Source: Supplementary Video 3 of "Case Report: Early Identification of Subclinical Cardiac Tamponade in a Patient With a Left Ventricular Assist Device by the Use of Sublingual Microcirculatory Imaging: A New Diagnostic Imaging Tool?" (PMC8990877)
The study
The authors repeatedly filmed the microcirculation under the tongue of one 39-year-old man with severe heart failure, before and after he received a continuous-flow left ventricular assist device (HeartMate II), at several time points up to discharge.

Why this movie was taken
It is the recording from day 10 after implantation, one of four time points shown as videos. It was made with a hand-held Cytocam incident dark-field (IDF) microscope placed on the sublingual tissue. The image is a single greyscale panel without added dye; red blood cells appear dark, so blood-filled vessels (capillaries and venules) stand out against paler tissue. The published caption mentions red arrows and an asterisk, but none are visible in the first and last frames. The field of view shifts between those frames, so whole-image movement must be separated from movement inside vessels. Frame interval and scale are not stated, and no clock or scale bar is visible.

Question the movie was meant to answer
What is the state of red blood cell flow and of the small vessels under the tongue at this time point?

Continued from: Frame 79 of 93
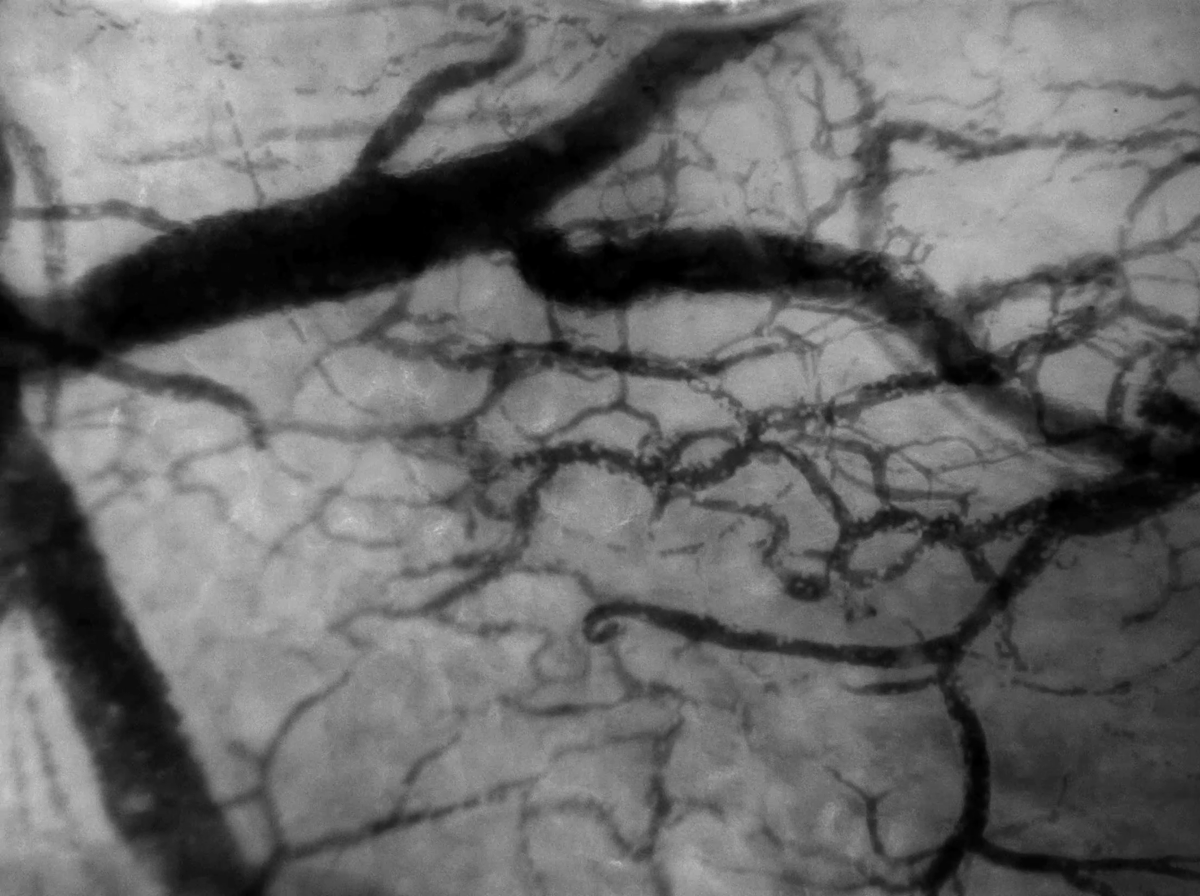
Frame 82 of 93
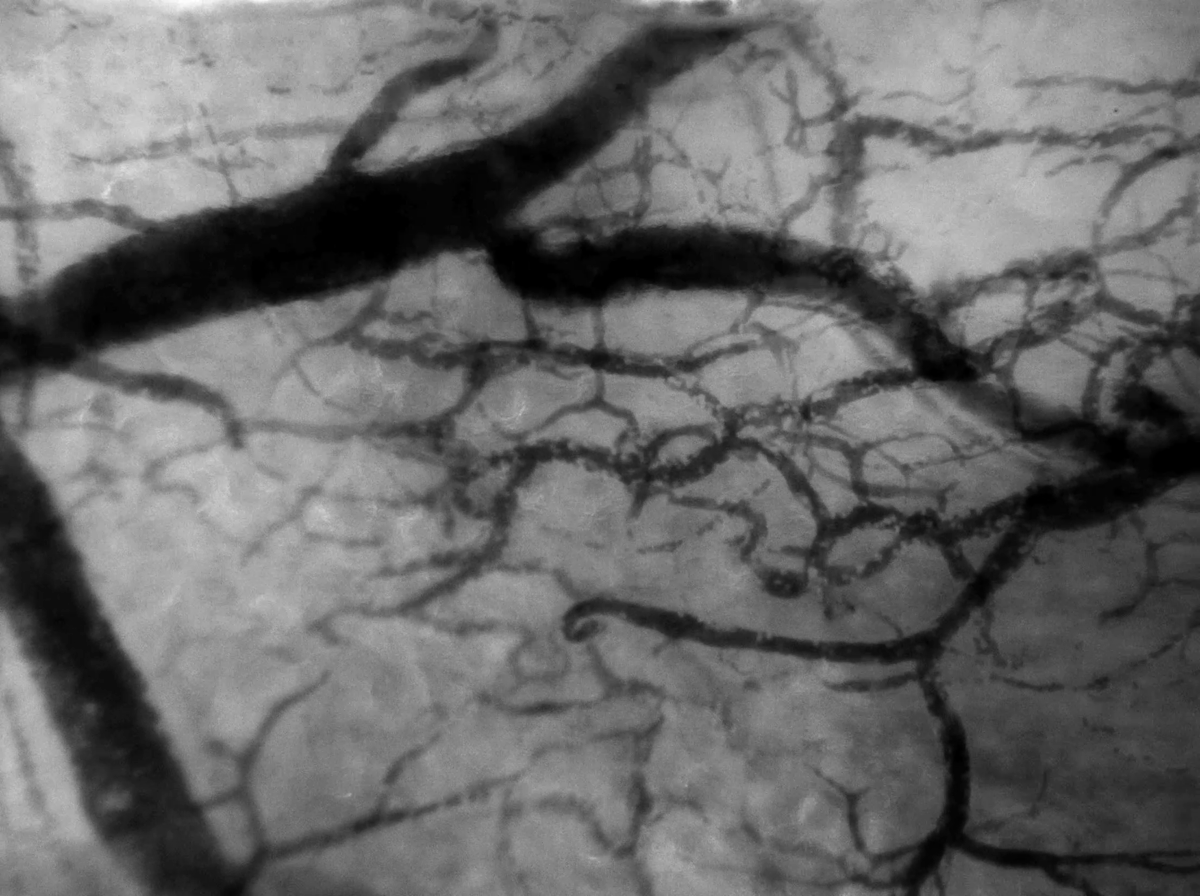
Red cells creep slowly toward the confluence in the thin vessel beside the oblique trunk, while the rest of the mucosal bed shows no lasting emptying, opening or change of calibre. Tissue or probe drift carries the side branch at the steep trunk mostly out of the field again; its earlier return still filled makes emptying an unlikely explanation. The trunk's pale flecks move sideways about as far as the nearby capillary branch point, so they remain poor markers of flow.

A tiny capillary segment between this trunk and the venule below the confluence looks darker by the end, perhaps because more red cells occupy it at this moment. Such uneven filling is common as cells and plasma pass through capillaries, but the venule's notched margin also looks crisper, so a focus change is the simpler explanation. A pale body slides from the tissue beside the branch below the hooked venule's junction onto that branch, probably on the mucosal surface. The central venules keep their beads in place.

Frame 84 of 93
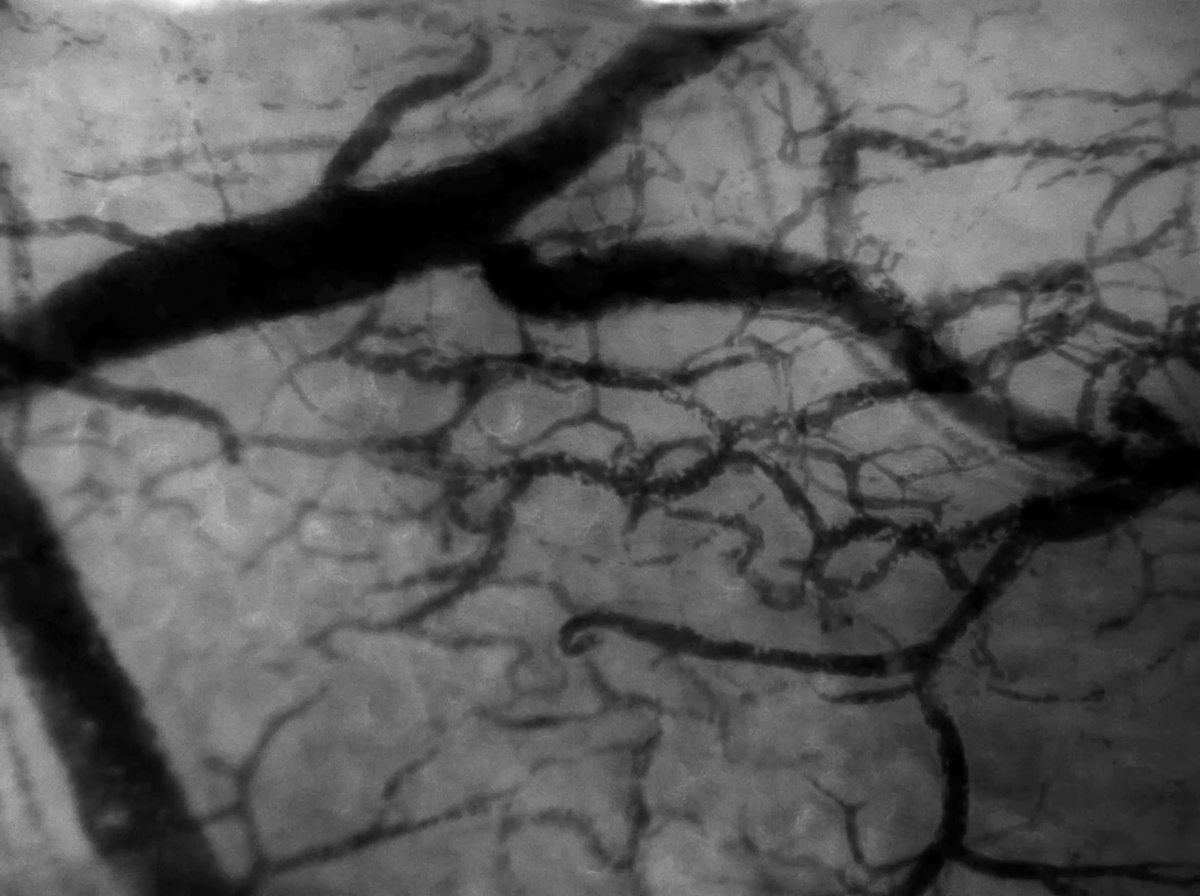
Red cells are almost still in the thin vessel beside the oblique trunk, and no vessel truly empties in this interval, although two seem to. The branch that descends from the hooked venule's junction looks interrupted just below the junction for one frame and then largely rejoined. The pale patch responsible slid in from the bare tissue beside the branch and goes on across the junction toward the hooked venule. It crosses vessel walls, so it is probably a bubble or shed cells in the saliva film lying over the blood, not a plasma gap or a narrowing.

The small coiled capillary end likewise turns pale in the last frame because a larger pale body comes to lie over it and blurs its outline. This hides the red cells and does not show that they have left.

Elsewhere calibres and filling hold while the tissue slides under the probe. The whole field darkens together, so this is illumination, not more blood.

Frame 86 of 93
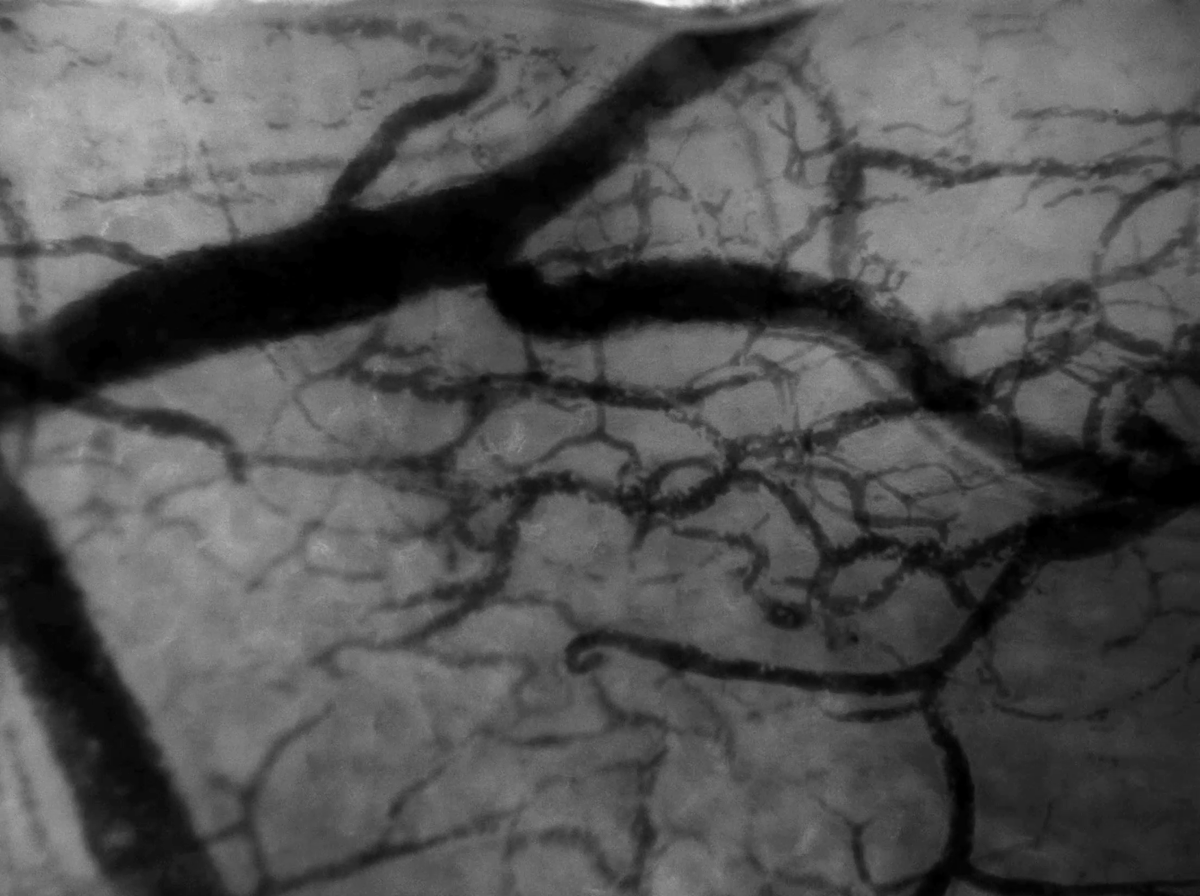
The small coiled capillary end beside the central loops is dark again from the first step of the interval, with the same ring it showed before, because the pale body that covered it has moved off. Its red cells were probably there all along, so this is not refilling and does not indicate intermittent perfusion.

The faint thin vessel above the oblique trunk shows a more evident break between two dark segments by the end. The segments shift slightly toward the confluence, so this is probably a plasma gap between groups of slowly moving cells, in keeping with the vessel's earlier creep. The branch below the hooked venule's junction is continuous, as expected once the surface body had passed.

The whole network slides together, bringing more of a beaded vessel beyond the trunk into the field. Calibres and overall filling hold. Flow is demonstrated only in the thin vessel, where it is slow; elsewhere it remains unmeasured.

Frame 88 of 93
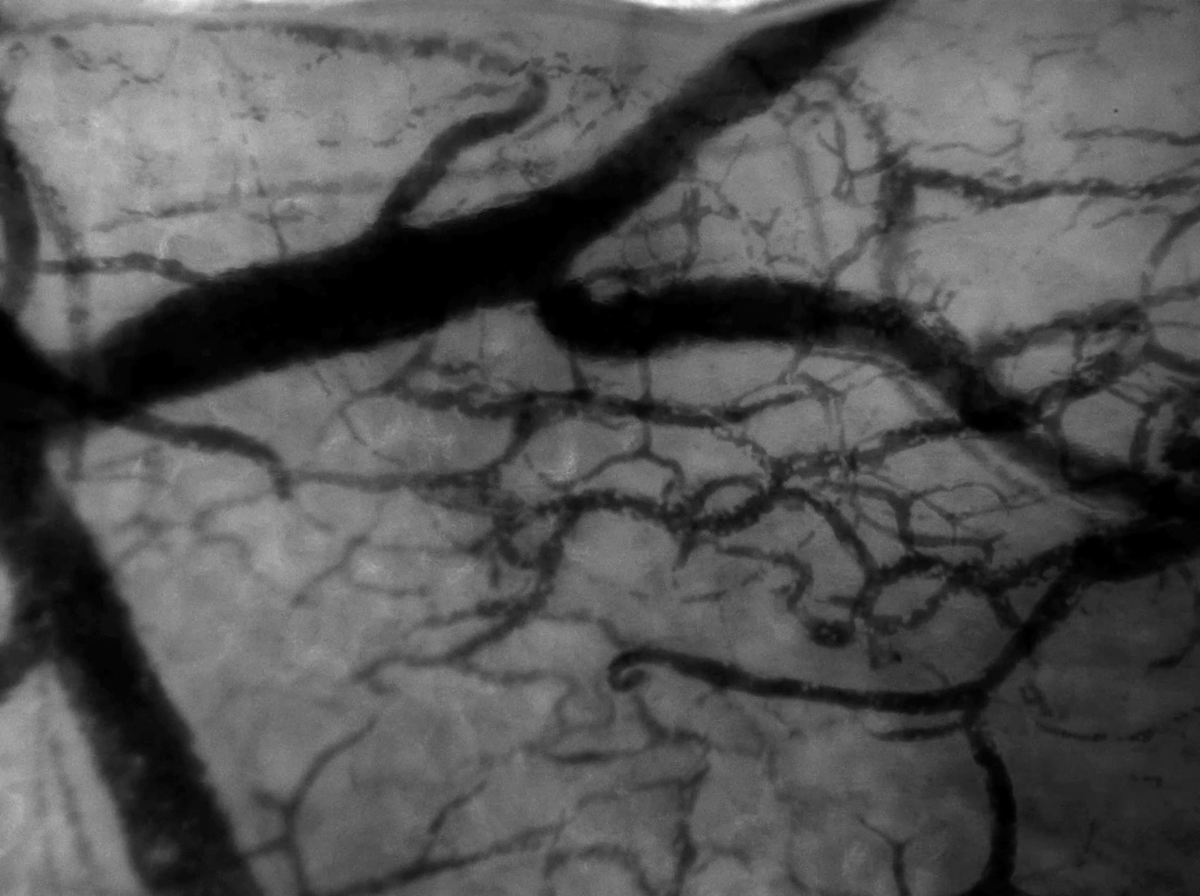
The mucosal bed keeps its large drainage vessels filled with red cells, and a quickening slide of the tissue under the probe, faster in the second step, brings more of them into view. The third large vessel now appears above the confluence, and the side branch beside the steep trunk returns, dark and broad. Both were outside the field, so neither has been recruited. The faint, grainy vessel that crosses the small feeder can also be followed on both sides of the confluence, so it probably passes at another depth rather than draining into it.

The small coiled capillary end stays dark and the branch below the hooked venule's junction stays continuous. The feeder's pale gap keeps its place near the bend, still giving no evidence of flow. In the thin vessel beside the oblique trunk the cells shift a little toward the confluence, though so large a slide makes this step less certain. The central venules keep their beads and their calibre, and their flow remains unresolved.

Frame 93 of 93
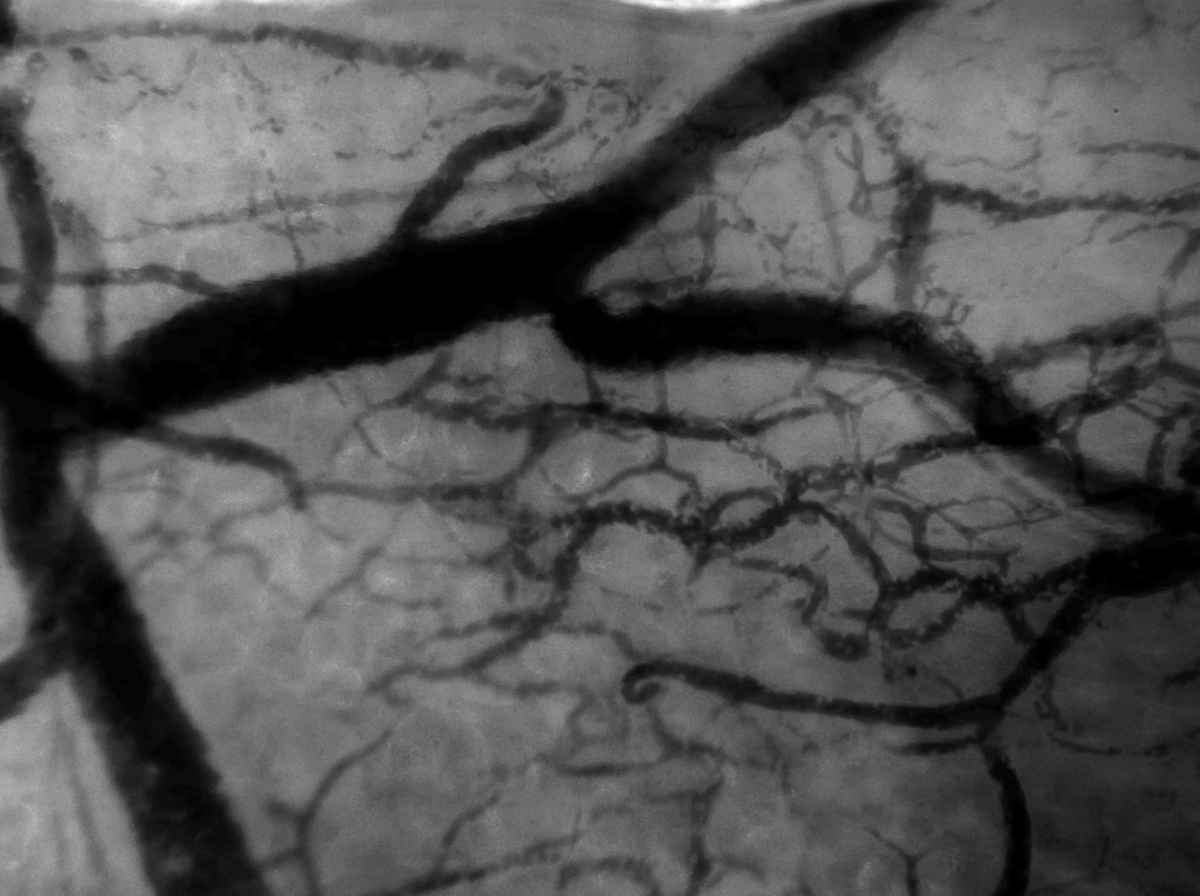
The mucosal bed ends the recording still well filled with red cells: trunks, tributaries and fine capillaries keep their calibre, and no branch is lost. In the thin vessel beside the oblique trunk the cells make one last shift toward the confluence and then come nearly to rest, as the tissue slide also slows after its first step. The central venules keep the same beads along their walls as at the start, so these mark an uneven wall or standing cells and not clusters being carried through.

The coiled capillary end stays filled, with slightly less contrast that a small change of depth would explain. The branch below the hooked venule's junction remains joined. The beaded vessel beyond the oblique trunk looks fuller, but its shift further into view and focus makes recruitment unlikely.

Overall, this day-10 recording supports a dense, filled network in which flow is visible in one thin vessel, where it is slow, stops and reverses. It shows no sustained emptying, but cannot establish flow in the trunks and central venules or the pump's contribution.

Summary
The sublingual mucosa receives blood through arterioles; capillaries exchange oxygen and drain into venules. Only haemoglobin gives contrast here, so the movie shows where red cells are, not vessel walls or plasma. From frame 1 to frame 93 the trunks, probably collecting venules, the winding central venules and the fine capillaries stay filled at steady calibre, with no sustained emptying or recruitment. The tissue slides under the probe throughout, bringing large vessels such as the confluence into view.

Against that slide, one thin vessel beside the oblique trunk carries red cell segments that can be followed. They creep toward the confluence (frames 1–43, with a pause at 13–17), run back (43–47 and 51–59), stand nearly still (62–70) and then move mainly toward the confluence in short steps. The central venules keep the same beads along their walls from first frame to last. Pale bodies that seem to interrupt the oblique trunk, the hooked venule and its branch also cross vessel walls and bare tissue, so they are probably bubbles or debris in the saliva film.

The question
The movie answers the question partly. The state of the small vessels is the clearer half: the visible network is dense and filled, without lasting capillary emptying. Flow is demonstrated only in the thin vessel, where it is slow, intermittent and reversing. This cannot be extended to the whole bed: fixed beads in the central venules fit standing cells, an uneven wall or fast streaming too uniform to see, and the trunks are too dense to judge. Starting, stopping and reversing flow is also a recognised sign of probe pressure, and saliva or bubbles of occlusion, in scoring such recordings [PMC4722634]. Speed in real units is unknown without a time scale. One recording from day 10 cannot show improvement or attribute it to the pump.

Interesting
First, the thin vessel's red cells stop and reverse. Probe pressure is a leading explanation, because the reversals partly match movements of the surface bodies, though they do not simply follow the tissue slide. Weak driving pressure or raised venous pressure could also do it: the caption of the later recording mentions a cardiac tamponade, but this movie cannot show whether it was already present. The movement is clear, its cause is not. Repeating the view with the probe barely touching, alongside venous pressure, would separate these.

Second, the central venules are strikingly winding and carry fixed beads. The winding could be normal sublingual anatomy or remodelling under raised venous pressure; the beads could be wall irregularity or standing cells. Faster imaging, and comparison of matched sites before implantation and in healthy people, would help.

Third, the steep trunk's pale flecks travel with its wall. They may be overlying scatter or adherent white cells; confidence is low. Refocusing through the wall would help. By contrast, the brief paling of the coiled capillary end at frame 84 and the interruption of the branch at frame 83 are surface bodies passing over, and show why gaps must be tracked before they are read as flow.

